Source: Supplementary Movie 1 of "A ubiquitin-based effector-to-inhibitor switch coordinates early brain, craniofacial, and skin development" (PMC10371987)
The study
The authors study KLHL4, a substrate adaptor for the CUL3 ubiquitin ligase, in early development of the ectoderm. They use human stem cells, chick embryos and biochemistry, and also look at cell shape and actin in cultured human RPE-1 cells.

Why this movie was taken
It is part of the tests of whether KLHL4 affects the actin cytoskeleton. Two panels, shown in grey: left, cells treated with control siRNA ("si Control"); right, cells treated with siRNA against KLHL4 ("si KLHL4"). From the methods, these are live RPE-1 cells expressing the actin filament marker P-tractin, fused to EGFP or tdTomato (which one is not stated for this movie), filmed by spinning disk confocal with a 60x or 100x objective; frames are probably maximum projections of Z-stacks. The printed clock runs from 00:00 to 10:00 over 61 frames, which fits the stated 10 s interval and so about 10 min. No scale bar is visible.

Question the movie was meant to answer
Do the actin cytoskeleton and its movements differ between control and KLHL4-siRNA cells, and if so, how?

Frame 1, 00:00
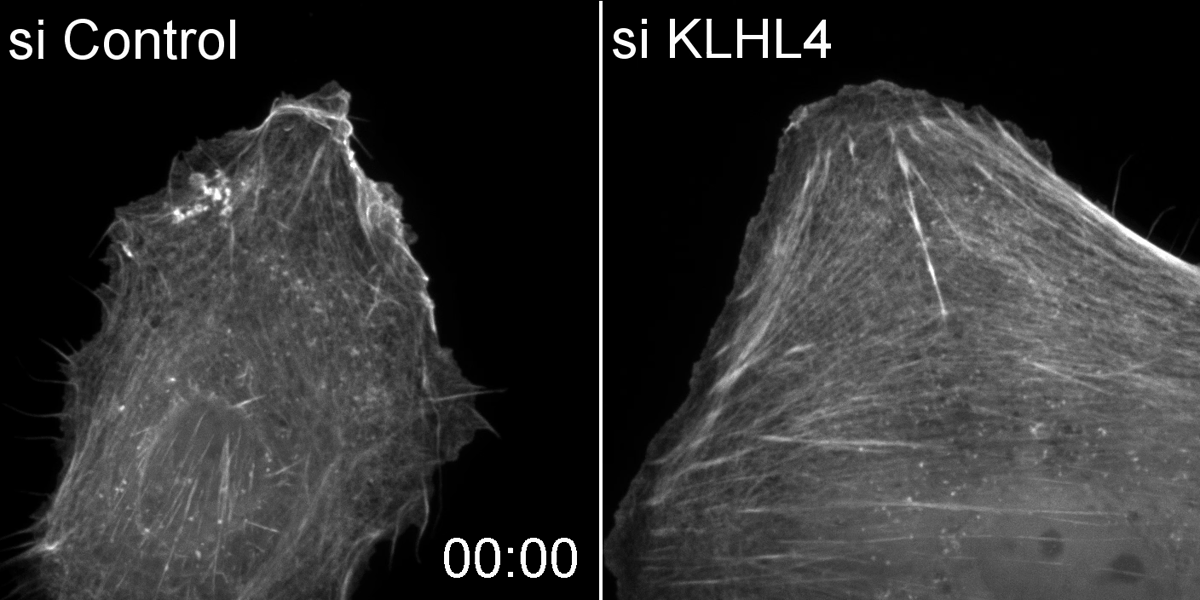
These human RPE-1 cells carry P-tractin, which binds actin filaments, so signal reports filament density but not directly tension or assembly rate. In such cells, branched actin driven by Rac and Arp2/3 pushes out lamellipodia and ruffles, formins and bundlers build filopodia, and myosin II pulls on stress fibres anchored at focal adhesions. Rho-family GTPases set the balance. KLHL4 selects substrates for CUL3, so depleting it could shift that balance by altering the ubiquitylation of a regulator; the movie tests whether actin organisation and turnover change over minutes.

At the start, the control cell has a ragged, active-looking margin: actin is concentrated in folds at its tip and along one flank, probably ruffles, and thin spikes that could be filopodia or retraction fibres project from its sides. A cluster of bright, partly ring-shaped actin structures near the front may be ruffle-derived macropinosomes or actin-coated vesicles. Its interior holds a fine meshwork of slender fibres, with straighter, parallel fibres crossing the nuclear region. These may be a perinuclear actin cap, the contractile bundles that press on the nucleus in other cells (PMC5974301), or fibres beneath it.

The KLHL4-siRNA cell has a smoother margin with a narrow actin fringe and one tiny bright fold beside its tip, and long, aligned bundles fill its body. A thick cable along its concave edge suggests contractile tension. With one cell per condition and no motion yet, these differences could still be cell-to-cell variation.

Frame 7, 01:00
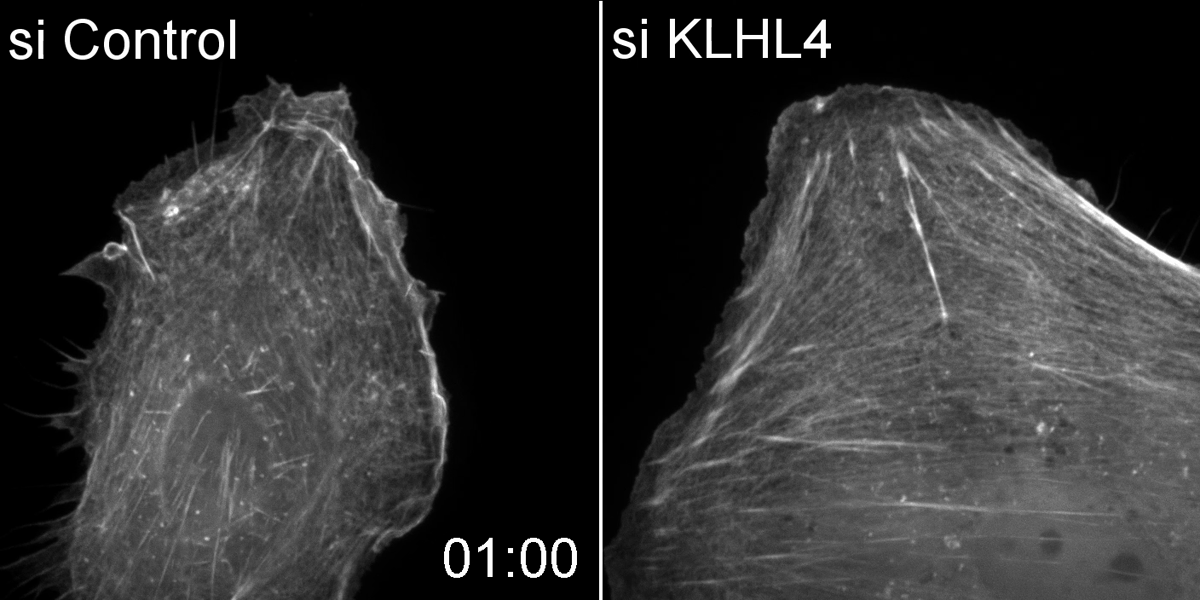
The control cell is rebuilding its cortex within tens of seconds, probably through fast Arp2/3-driven assembly coupled to rapid disassembly and local contraction. Its spiked lower flank pulls in by about 20 s, leaving a smooth, actin-rich rim. Meanwhile, a thin ruffled sheet spreads beyond the transverse bundle at the tip, and from about 40 s a new pointed protrusion grows on the opposite flank, with an actin ring at its base by one minute. Slender filopodia-like spikes also appear along the front.

The bright actin cluster breaks into smaller puncta and fades, so its filaments are short-lived. That fits macropinosomes shedding their actin coats, though uptake is not shown and a collapsing ruffle remains possible.

The KLHL4-siRNA cell is not frozen. The tiny fold beside its tip vanishes within 10 s, another rises there from about 30 s and shrinks to a bright spot by one minute, and the narrow lamellipodium alongside advances modestly. These are probably small ruffles. Yet its thick bundles and edge cable barely move, as expected for well-anchored stress fibres. This supports a difference in remodelling as well as architecture, at least between these two cells.

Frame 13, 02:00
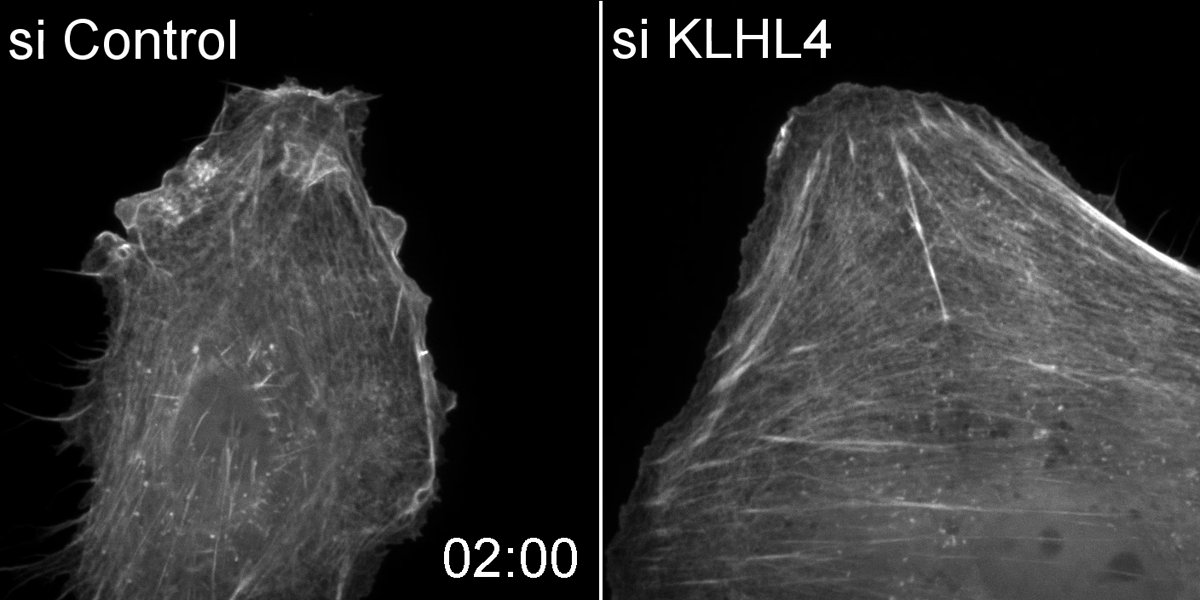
The control cell keeps recycling its front: sheets extend, fold back and are replaced within tens of seconds, probably as Arp2/3-driven assembly alternates with disassembly and myosin pull. The actin band behind the tip breaks up from about 01:20 and a crumpled, actin-edged fold takes its place. A band lost this fast was more likely a ruffle or transverse arc than an anchored stress fibre. The tip margin meanwhile gathers into a dense actin edge by 01:50, and a rounded, actin-rimmed lobe swells from the flank, either a small lamellipodium or a bleb regaining its cortex.

At the shoulder, the thin sheet draws back while actin puncta regroup into two dense clusters. This renewal favours repeated ruffle collapse over simple uncoating of macropinosomes. The pointed protrusion shortens and rounds, leaving thin spikes, probably retraction fibres.

The KLHL4-siRNA cell loses its first bright spot by about 01:20 as a stronger fold rises beside it and the edge there draws back slightly, so ruffling recurs at this one site. A low lobe also appears beside the edge cable but makes no steady gain yet. Its bundles and edge cable hold position, so its protrusive machinery works, but on a smaller scale.

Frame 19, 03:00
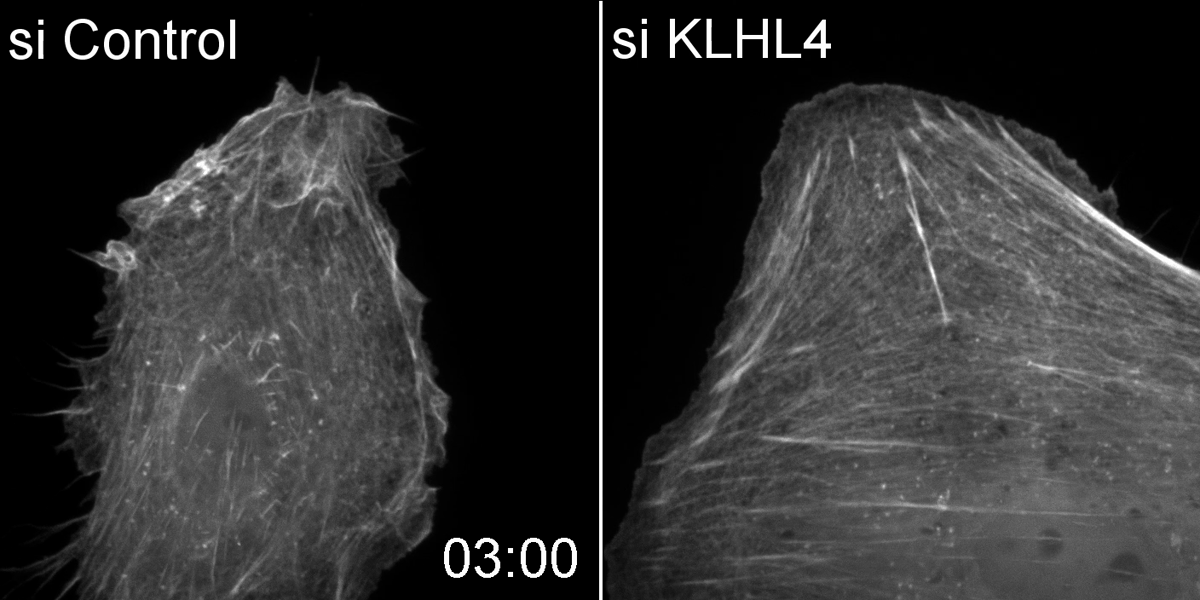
The control cell shifts where it protrudes, with sheets growing at one site while others collapse, as expected if Rac activity is local and brief. A thin sheet spreads from one side of the tip from 02:10, then by 02:50 wrinkles and bears spikes, probably filopodia or bundles left as the sheet withdraws. Behind it, the crumpled fold drifts rearward and gathers into a curved actin ridge by 02:40, consistent with retrograde flow and myosin pull compacting a collapsing ruffle.

The rounded flank lobe flattens within about 30 s, its actin rim folding inward; that still fits a lamellipodium or a retracting bleb. The shoulder also draws in, its puncta condensing at the edge as fibres align along the straightening margin. Deeper in the cell, the straight fibres crossing the nuclear region thin out, their coverage falling by roughly 40% in this minute. If they form an actin cap, the nucleus is probably being released from some of its load.

The KLHL4-siRNA cell disassembles its small fold by about 02:30 and widens its lamellipodium slowly beside the edge cable. Its bundles hold position, so slow, smooth protrusion coexists with a stable contractile array.

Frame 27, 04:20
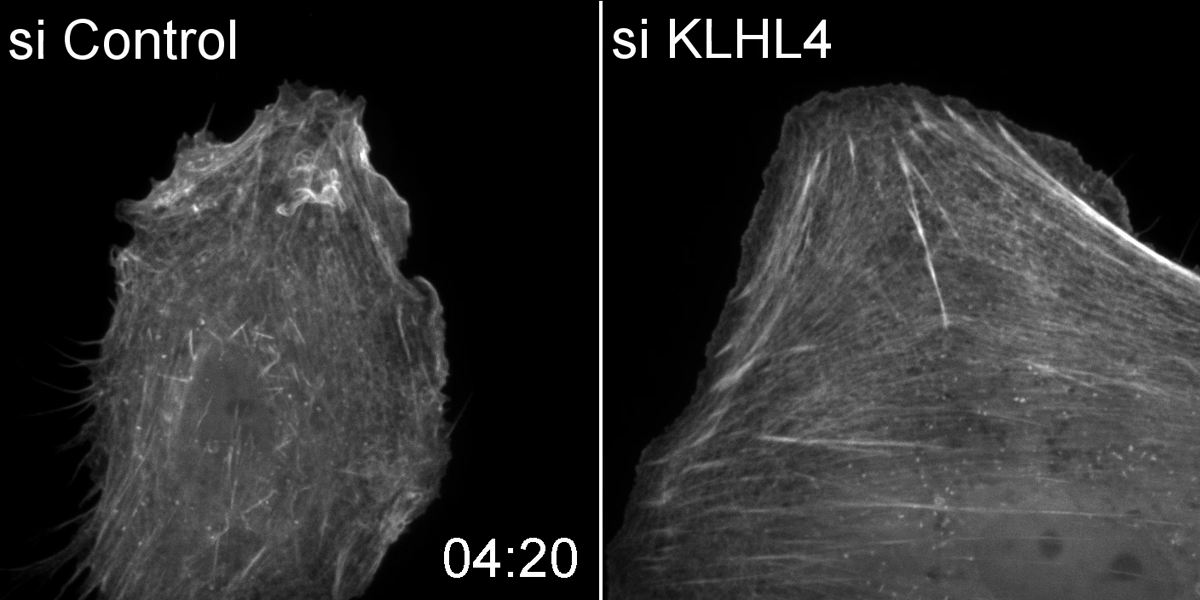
The control cell sends protrusion down one flank in sequence, probably as local Rac and Arp2/3 activity switches on beside regions that are stalling. The sheet beside the tip rounds up with a dense actin rim by 03:30, then folds into a compact band by about 04:10. Just behind it, a faint, thin sheet that began near 03:10 spreads, then gains its own rim, and a third lobe swells farther back, its edge curling by 04:20. Each actin-rich rim probably marks slowing or upward folding of the edge. The long bundle beneath weakens toward the rear, so tension there may be easing.

The crumpled ridge behind the tip now stays nearly in place and brightens into loops. That suggests a dorsal ruffle closing, perhaps into macropinosomes, though uptake is not shown. The shoulder's clusters disperse as a small spiked sheet emerges.

The KLHL4-siRNA cell slowly broadens its smooth lamellipodium beside the cable, while its bundles stay fixed.

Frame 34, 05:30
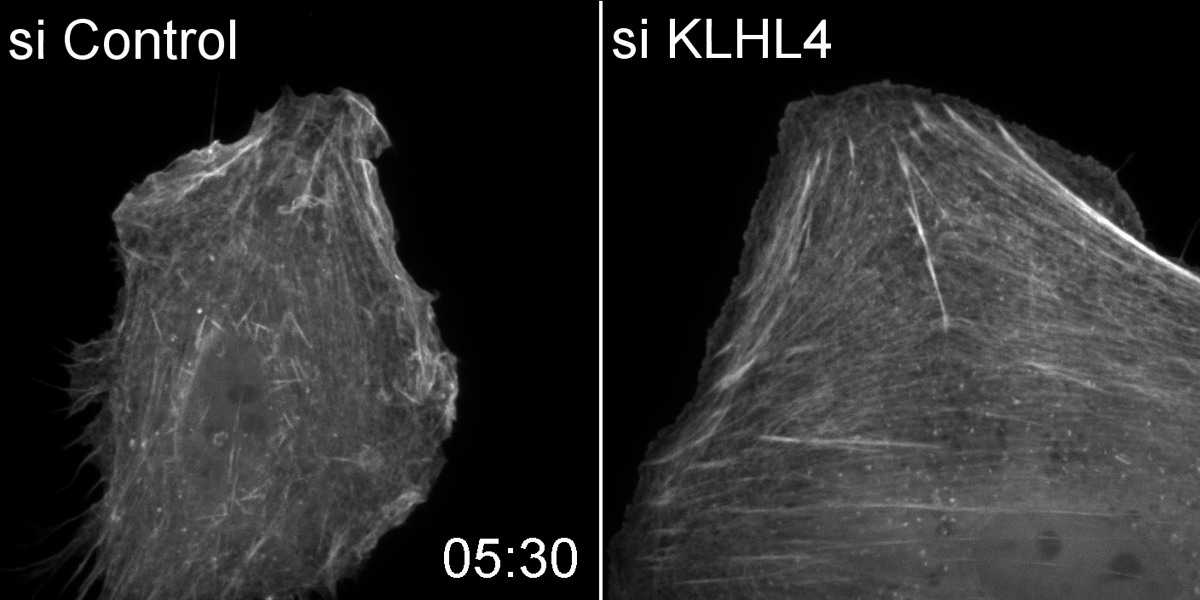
The control cell's flank protrusions stall and collapse in the same front-to-rear order in which they formed, probably as Rac/Arp2/3 assembly drops below disassembly and myosin pull. With the sheet beside the tip already compacted, the rimmed lobe behind it folds in by about 04:50. The third lobe, farther back, follows by 05:00-05:20, leaving long actin folds along a straighter margin. Small actin loops and puncta gather at its rear, perhaps ruffle remnants or macropinosomes, while a thin sheet starts just beyond them near 05:10.

Protrusion also restarts at the tip, where a sheet appears by 04:50, its straight actin edge swinging rearward as it folds. Small spiked sheets emerge between the fibres on the opposite flank, while the shoulder's rounded sheet collapses onto its bundle. The dorsal ridge thins and dims almost in place, favouring disassembly over the macropinosome closure suggested earlier.

The KLHL4-siRNA cell enlarges its smooth lamellipodium beside the cable until about 04:40, then pauses without folding back. Its edge probably stalls because assembly and rearward loss come into balance, whereas the control's edges collapse. Its bundles hold position.

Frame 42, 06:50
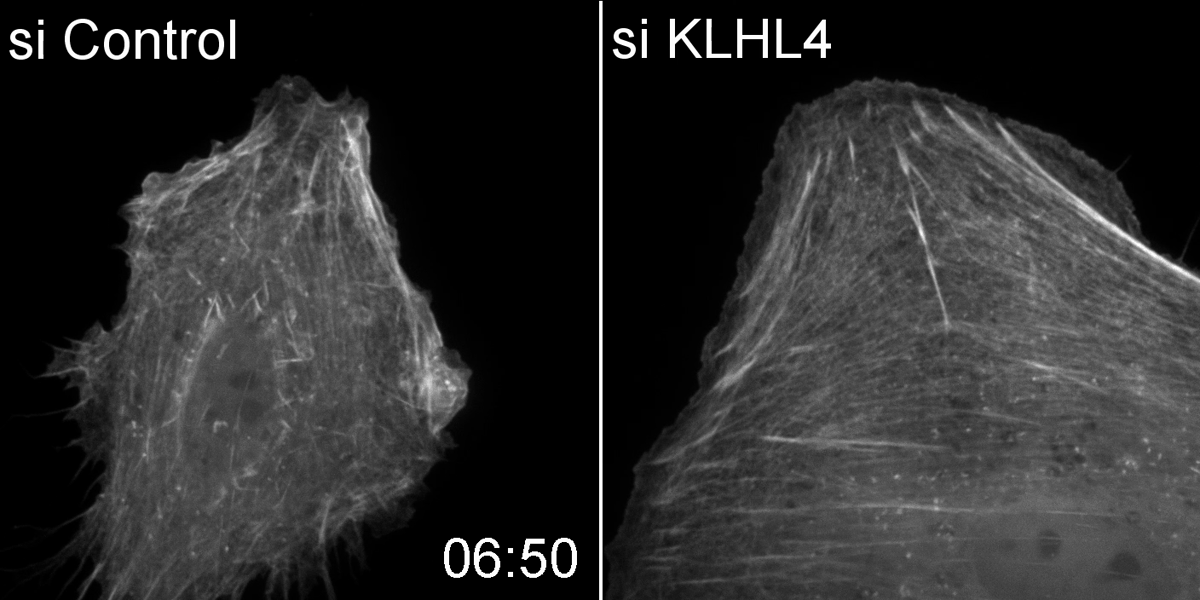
The control cell turns its collapsed ruffles into dense actin and then dissolves them, while its flank bundle tightens. The sheet at the tip folds inward by 06:00 and compacts into a bright loop by 06:10-06:20, which then opens and dims. Neighbouring fibres draw into straighter, denser bundles, probably as myosin II aligns filaments left by the retracting margin. A new thin sheet appears at the tip by 06:50.

Farther back, a rounded, actin-rimmed lobe emerges from the folded ruffle remnants by 06:00. It becomes angular and fills with puncta, then compacts by 06:50. Such rapid rounding could be a bleb rebuilding its cortex or a small Arp2/3-driven ruffle. Below it, the margin withdraws, leaving short spikes that are probably retraction fibres. On the opposite flank a spiked sheet spreads by about 06:00 and holds. The dorsal ridge narrows to a short transverse bar but remains, so some of its filaments outlast the ruffle. Beside the nucleus, an actin bundle brightens along one edge, so contractile-looking actin is also being rebuilt inside.

The KLHL4-siRNA cell keeps its bundles and cable in place, and its lamellipodium makes little net advance, so its edge is now nearly steady.

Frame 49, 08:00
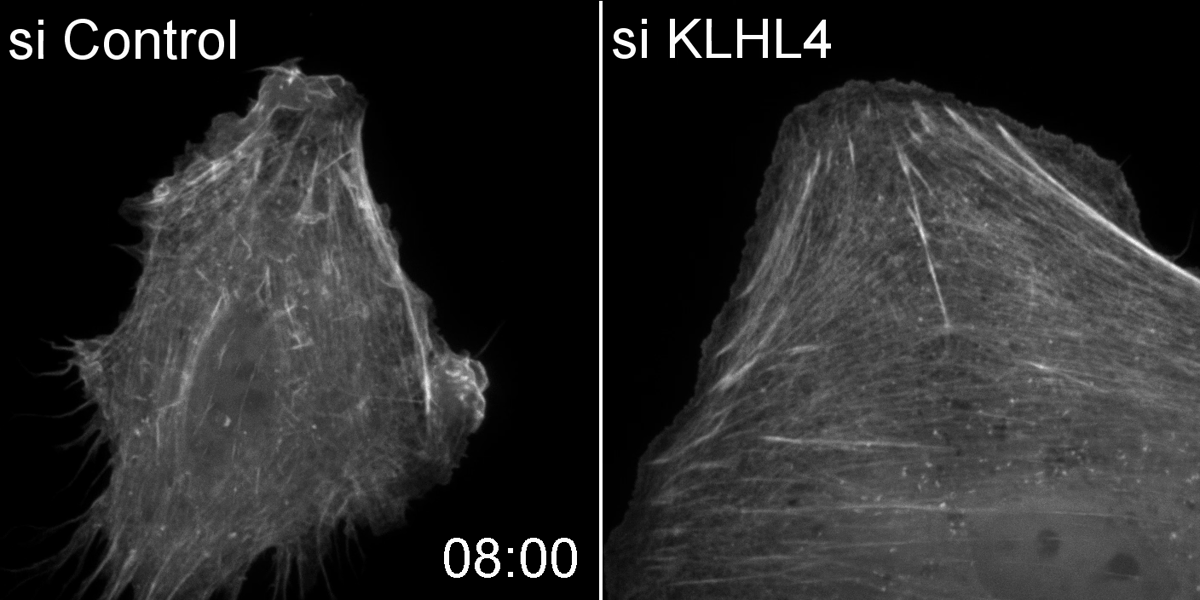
The control cell re-protrudes from sites that had just collapsed, probably because the Arp2/3 network is rebuilt as actin from the old folds is recycled. At the tip, a thin sheet spreads first to one side by 07:10, then across the concave margin by 07:20-07:40. Its leading edge brightens at 07:50 and crumples into angular folds by 08:00, so a full advance-and-fold cycle takes about a minute.

The compacted flank lobe swells outward again, becoming spiky by 07:40 and then rounding behind a dense, folded rim. Its repeated growth, puncta and spikes favour an Arp2/3-driven ruffle over the bleb considered earlier. A smooth sheet also widens along the margin just rearward. Beside it, several strands draw into one straighter cable, probably through myosin II pull and bundling, so this cell can build contractile bundles while ruffling. The spiked sheet on the opposite flank starts to withdraw from about 07:30.

The KLHL4-siRNA cell keeps its bundles and cable in place, but its smooth lamellipodium resumes advancing, mostly in a burst at 07:00-07:30, and holds what it gains. Its protrusion is therefore stepwise and persistent, and the contrast lies mainly in how fast and how often the control's edge collapses and is remade.

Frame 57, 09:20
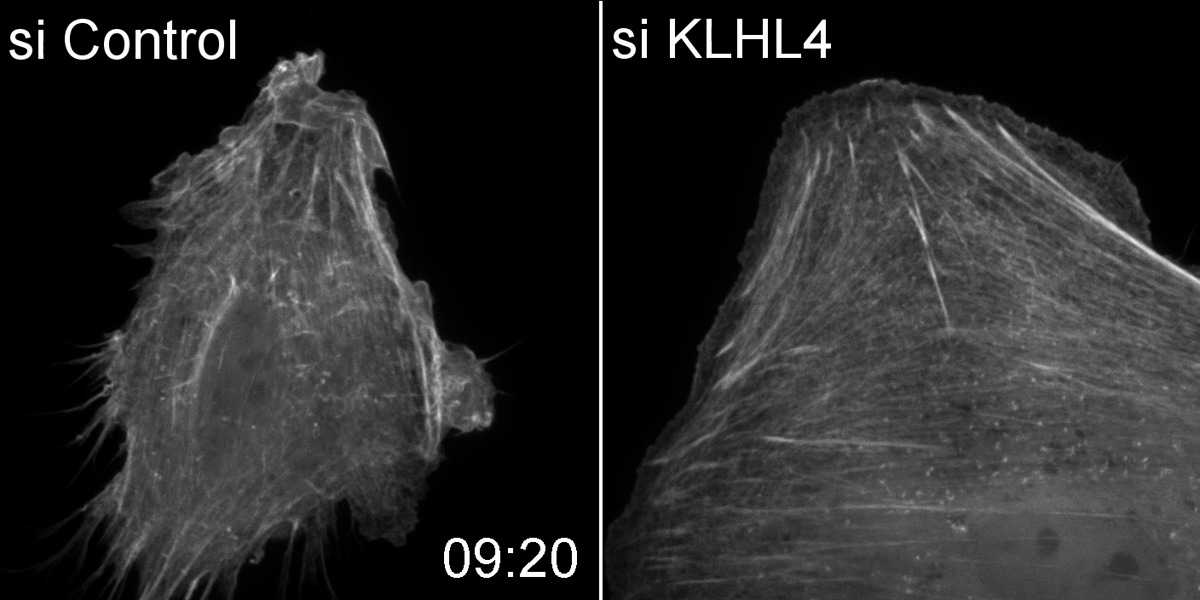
The control cell keeps moving its protrusions around its edge and turns collapsed ruffle margins into new bundles. At the tip, the crumpled sheet folds into rounded, actin-rimmed knobs by 08:30-08:40, which build into a compact projection by 09:20. These could be curling ruffles or small blebs regaining cortex. Beside them, a pointed sheet extends by 08:30 and its actin-rich edge swings back against the flank by 09:20, echoing the earlier fold there and suggesting that this corner is repeatedly reactivated, perhaps by local Rac.

The flank lobe pulls in by 08:30, then regrows from 08:50 as a spiky, then rounder sheet. As it pulls in, the inner part of its rim moves up against the neighbouring cable and settles as a second, parallel strand by about 09:00, probably through myosin II compaction. The older strand stays in place and dims from about 08:40, so these bundles form and turn over within minutes. The smooth sheet behind withdraws while another spreads farther rearward. The opposite flank retracts strongly, leaving dense puncta and long spikes, probably retraction fibres.

The KLHL4-siRNA cell keeps its bundles and cable in place while its lamellipodium gains a little more until about 08:40, then pauses, so its contractile array outlasts the control's.

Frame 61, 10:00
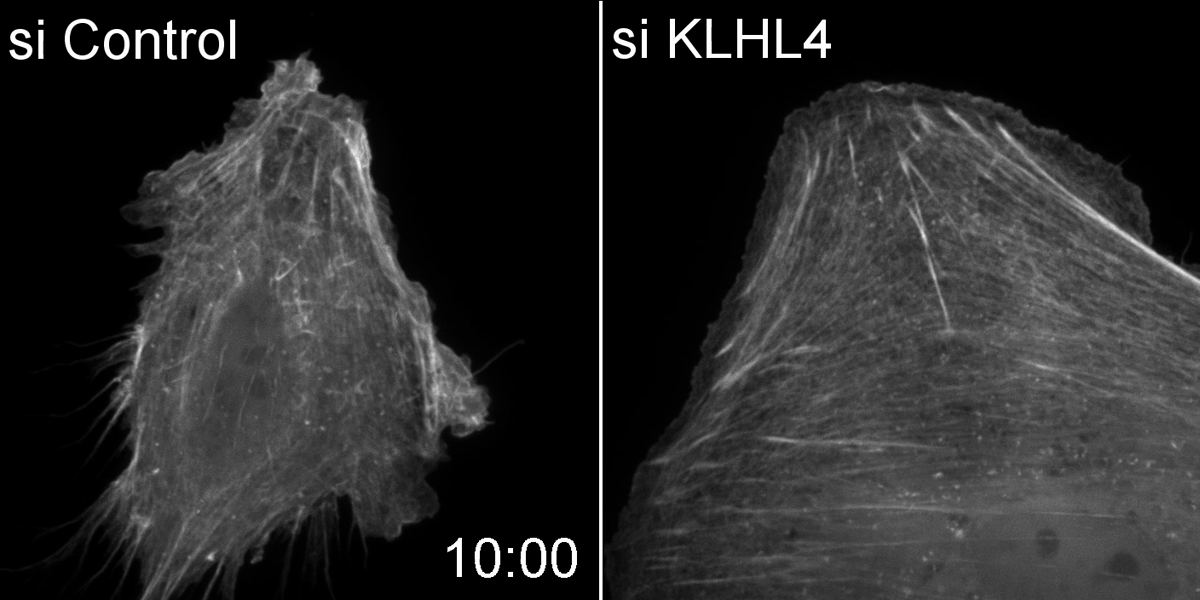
The control cell is still remodelling as the movie ends. The pointed sheet beside its tip folds fully against the flank by 09:40 and condenses into bright actin beside the bundle by 10:00, probably through myosin pull and loss of Arp2/3-driven growth. A faint sheet emerges on the tip's other side by 09:50, so protrusion again switches sites. The flank lobe turns angular and compacts, while a broad thin sheet keeps spreading farther back. The opposite flank goes on withdrawing, its actin drawing into a straighter, brighter rim that leaves long spikes, probably retraction fibres. The bundle beside the nucleus also dims, extending turnover to interior actin.

The KLHL4-siRNA cell raises one small fold at its tip, brightest at 09:40 and mostly gone by 10:00, so it can ruffle quickly, but its bundles and cable persist.

Over ten minutes, this pair fits KLHL4 loss favouring stable bundles over ruffling, perhaps through altered Rho/Rac balance. Differences in spreading or polarity between two single cells could also explain it, and no substrate is identified here.

